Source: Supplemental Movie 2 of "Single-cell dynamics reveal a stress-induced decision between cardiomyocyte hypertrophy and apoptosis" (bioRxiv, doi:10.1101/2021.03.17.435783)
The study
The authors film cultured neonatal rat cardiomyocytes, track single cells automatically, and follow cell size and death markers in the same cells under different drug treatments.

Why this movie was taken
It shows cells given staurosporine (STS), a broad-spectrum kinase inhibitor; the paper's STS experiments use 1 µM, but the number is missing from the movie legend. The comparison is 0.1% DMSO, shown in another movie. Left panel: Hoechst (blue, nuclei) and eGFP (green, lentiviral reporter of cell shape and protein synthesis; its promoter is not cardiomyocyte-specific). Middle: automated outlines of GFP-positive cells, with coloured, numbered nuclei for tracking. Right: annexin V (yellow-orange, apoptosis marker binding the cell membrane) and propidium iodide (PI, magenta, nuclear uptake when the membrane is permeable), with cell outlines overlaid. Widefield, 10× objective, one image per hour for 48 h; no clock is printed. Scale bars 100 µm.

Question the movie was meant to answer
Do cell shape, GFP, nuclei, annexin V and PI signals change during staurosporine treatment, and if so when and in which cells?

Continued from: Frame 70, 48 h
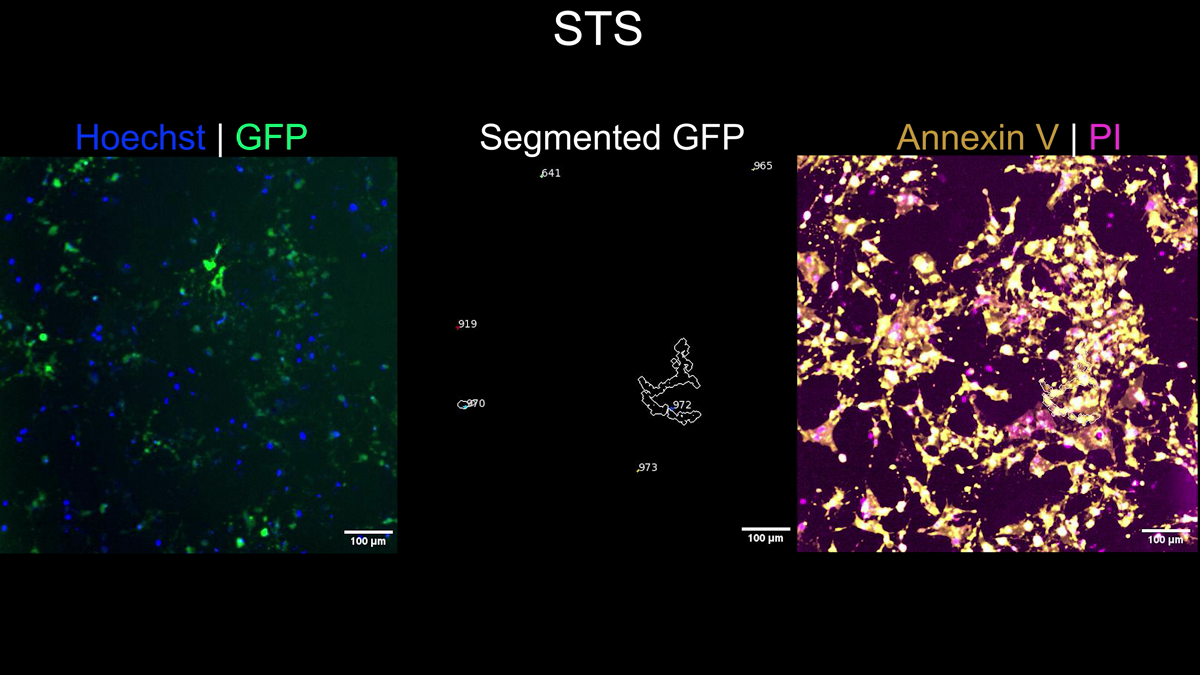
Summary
Living cardiomyocytes stay spread through adhesions and a tensioned cytoskeleton, keep phosphatidylserine on the inner membrane leaflet and exclude PI. Staurosporine, which blocks many kinases, dismantles these states, but each cell fails on its own schedule. At 0 h most GFP-positive cells are spread and annexin V-negative, though a few are already positive. Within 1 h processes shorten or bead across the field, mostly without death markers; only the upper-left cells go on to round up and turn annexin V-positive by 2–3 h. New positives appear from 7–8 h, and the annexin V area then climbs gradually, from about 4% of the field at the start to 13% at 17 h, 20% at 23 h and a plateau near 27% by 36 h. The brightest GFP cell collapses at 22–23 h and becomes annexin V-positive at 23–24 h. Left-central cells die from about 20 h and upper-right cells from about 24 h; the last visible holdouts die between 30 and 47 h. Nuclei shrink as cells die but, with annexin V-positive remnants, stay attached. The staggered timing probably reflects variable delays to apoptotic commitment, which was not measured.

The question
Largely answered. Cell shape changes first (outlined area down by a fifth at 1 h, almost nothing left by 40 h), GFP declines throughout, annexin V spreads from 7–8 h, and PI accompanies or follows it. Upper-left cells respond first; the brightest cell, an upper-left pair and two lower-central cells respond late. Most nuclei persist, but their median area falls by about a third from its starting value; fragmentation cannot be judged at 10×. In the DMSO movie annexin V covers only about 2% rising to 5%, GFP rises and nuclear area does not fall, so culture stress, imaging damage or bleaching is unlikely to explain these changes. It is still one field per condition. Hourly images limit ordering, lost or flickering outlines limit tracking, and cell identity is unknown. In other work 1 µM staurosporine also causes apoptosis of neonatal rat cardiomyocytes (PMC5725119).

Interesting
1. Early retraction is separable from death, and cells die by different sequences. Processes bead within 1 h in cells that stay annexin V-negative for many hours. Later, left-edge and lower-central cells expose phosphatidylserine while broad; the brightest cell retracts about an hour earlier than exposure, and two central cells bead an hour or two before it; the lower-right cell loses GFP abruptly as PI and annexin V appear. Cytoskeletal failure and apoptosis may be partly independent. Fairly sure. Test: minute-scale imaging with caspase and actin reporters, with and without caspase inhibition.

2. Neighbours seem to die together, but timing does not show clear spread. Nuclei within about 30 µm turn annexin V-positive closer in time than shuffled pairs (5 against 10 h apart), but many probably share a cell; at 30–60 µm there is no excess, and farther away at most a weak one. Signals passing through gap junctions are therefore not supported here, though one field cannot exclude them. Test: many fields with membrane-defined cells, gap-junction blockers, sparse plating and post-movie troponin staining.

3. The brightest cell's remnant loses about a third of its GFP between 24 and 25 h but then keeps about three quarters of the rest to 48 h, while the lower-right cell loses nearly all its GFP within about an hour. Sealed or incompletely leaky fragments could trap GFP; aggregation could also explain it. Confident of the retention, not the cause. Test: photobleaching recovery of GFP and size-graded dextran entry.

